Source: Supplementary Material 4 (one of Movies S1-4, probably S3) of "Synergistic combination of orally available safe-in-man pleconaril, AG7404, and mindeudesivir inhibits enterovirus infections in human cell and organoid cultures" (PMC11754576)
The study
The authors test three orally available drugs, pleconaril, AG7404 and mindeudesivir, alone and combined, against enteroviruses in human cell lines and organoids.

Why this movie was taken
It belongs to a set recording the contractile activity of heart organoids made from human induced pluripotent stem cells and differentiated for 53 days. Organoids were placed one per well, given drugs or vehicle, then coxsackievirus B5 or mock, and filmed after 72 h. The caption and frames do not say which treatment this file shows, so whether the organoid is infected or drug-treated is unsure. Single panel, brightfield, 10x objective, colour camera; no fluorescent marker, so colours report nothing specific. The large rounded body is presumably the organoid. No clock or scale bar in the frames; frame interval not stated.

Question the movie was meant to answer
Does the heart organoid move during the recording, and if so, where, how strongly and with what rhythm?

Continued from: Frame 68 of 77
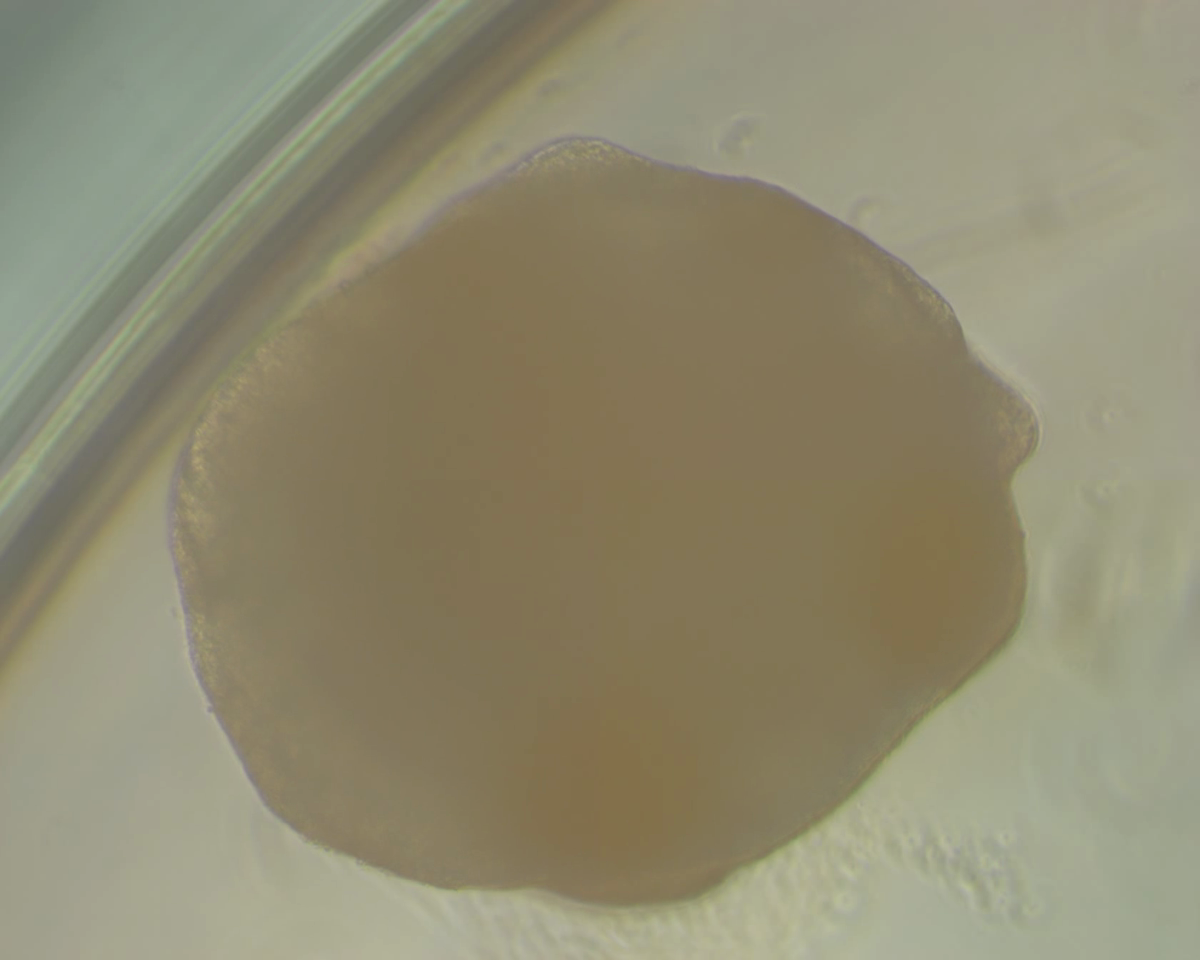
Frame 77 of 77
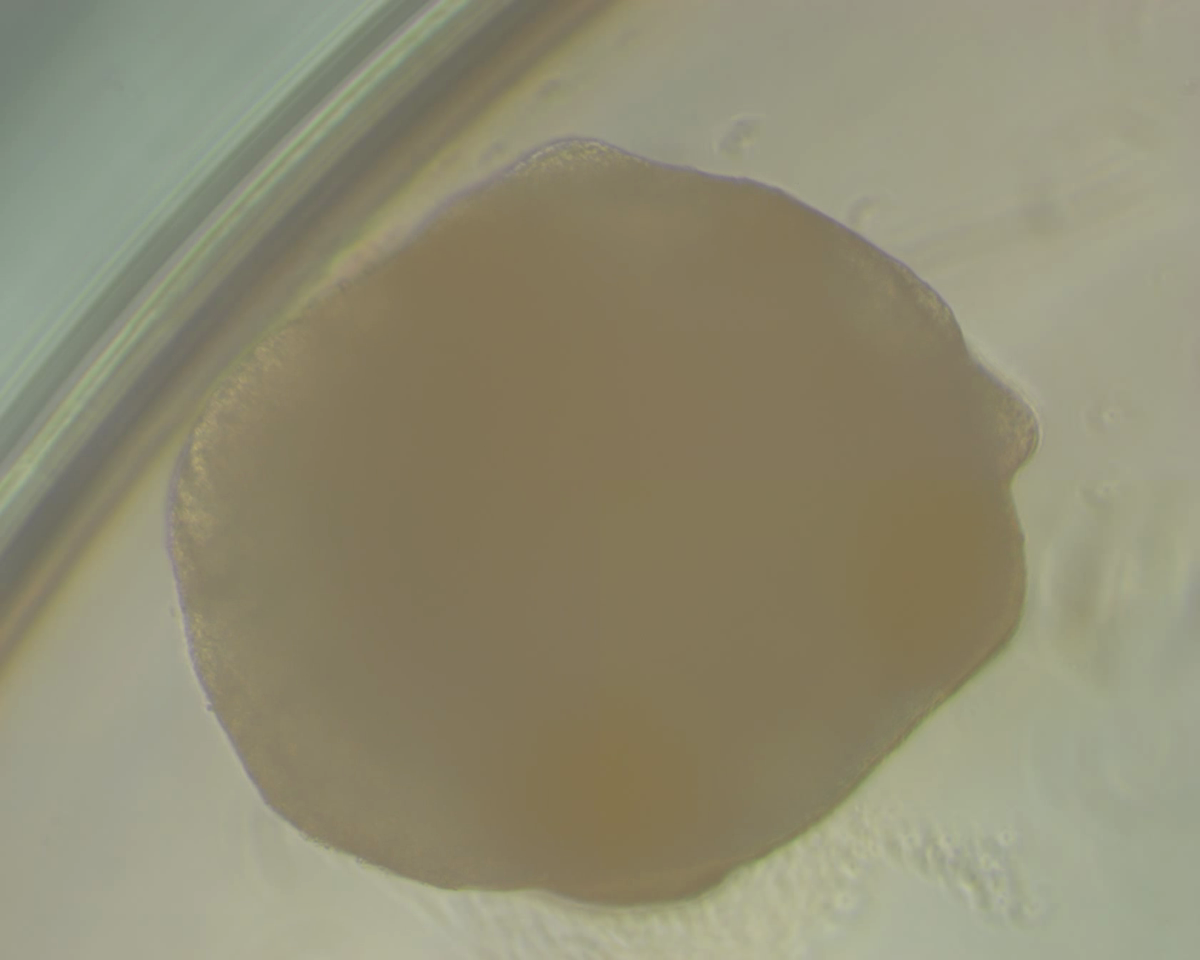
The organoid finished its tenth beat and made an eleventh, which is already receding as the recording ends. The wall below the bud peaks at frame 69, is nearly in by frame 71 and rests through frame 74, then moves out at frame 75, peaks at frame 76 and by frame 77 has given back about 0.3 of its 0.7 percent of the organoid's width. Eleven peaks average 7.3 frames apart, consistent with one pacemaker region still capturing the same coupled muscle.

At frame 77 the granular cap has already undone about half of its slide toward the bud and the opposite flank is nearly home, while the wall keeps about two thirds of its excursion. At frame 68 the cap had likewise been ahead, fully displaced before the wall peaked. The upper and far-side tissue therefore leads the wall through the beat, both out and back, rather than lagging behind it.

The organoid thus beats regularly with a small stroke, largest on the bud side, of less than one percent of its width. Excitable, contracting muscle therefore survives, but whether the small stroke reflects infection, drug, stiff tissue or little muscle cannot be told.

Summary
This 53-day heart organoid beats regularly with a small stroke. In such tissue generally, pacemaker-like cells depolarise, gap junctions spread the excitation, and calcium release makes coupled sarcomeres shorten and drag passive tissue with them.

With each beat the bud and the wall below it move out and back by about 0.7 percent of the organoid's width. The shoulder and granular cap on the upper border shift toward the bud by about 0.5 percent, the opposite flank moves inward by about 0.2 percent, and the lower border moves least. The outline is about 0.6 percent larger in area at the peak. The wall is drawn in at frames 1, 22 and 58 and out at frames 25 and 54. Peaks fall near frames 3, 10, 17 to 18, 25, 32, 39 to 40, 47, 54, 61 to 62, 69 and 76, averaging 7.3 frames apart, which suggests one dominant pacemaker region.

The longer drawn-in phase, as at frames 58 to 59, is probably rest. The wall moves out in about two frames and returns with a slow tail, so the outward bulge is probably tissue displaced by muscle shortening elsewhere, though the opposite reading remains possible. Stroke size showed no trend, and the organoid kept its outline throughout.

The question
The movie answers the question except for beats per minute. The organoid moves, most strongly at the bud and the wall below it, with smaller shifts of the upper border and far flank. Frames 22 and 58 against 25 and 54 show this best. The stroke is small but clear, since debris outside the organoid stays still, and it is the same in all eleven beats. The rhythm is very regular, about 7.3 frames per cycle, with no pause or extra beat. Beats per minute cannot be given without a frame interval. Of three companion recordings of other organoids, two beat rhythmically with larger movements of their borders and one shows no rhythmic motion. This organoid therefore belongs with the beating ones, but without knowing the treatments the movie cannot link its stroke to infection or drug. The darkening inside the organoid (frames 24 to 33 and from 56 on) does not follow the beat and is probably a camera tone adjustment.

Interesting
First, the rhythm is steady although the stroke is small. Pacing and coupling may be intact while little muscle shortens, or stiff tissue may absorb the force. I am sure of the pattern, not of its cause. Calcium imaging with force measurement, in mock and infected organoids, would separate these.

Second, motion is largest on the bud side and least along the lower border, and the outline widens at the peak. Working cardiomyocytes may be unevenly distributed, the base may stick to the well, or muscle may shorten in depth and squeeze tissue sideways. Confidence in the pattern is high, in its cause low. Troponin and fibroblast staining, side-on imaging, and filming the organoid freely suspended or turned over would test this.

Third, the opposite flank peaks almost a frame before the wall below the bud and returns about a frame earlier, with the cap in between (compare frames 24 with 25, and 68 with 77). This might reflect a contraction wave crossing the tissue toward the bud, or the far flank being pulled first and then pushed back. Confidence is high in the order and low in the cause. High-speed video with displacement tracking and voltage imaging would resolve the sequence.

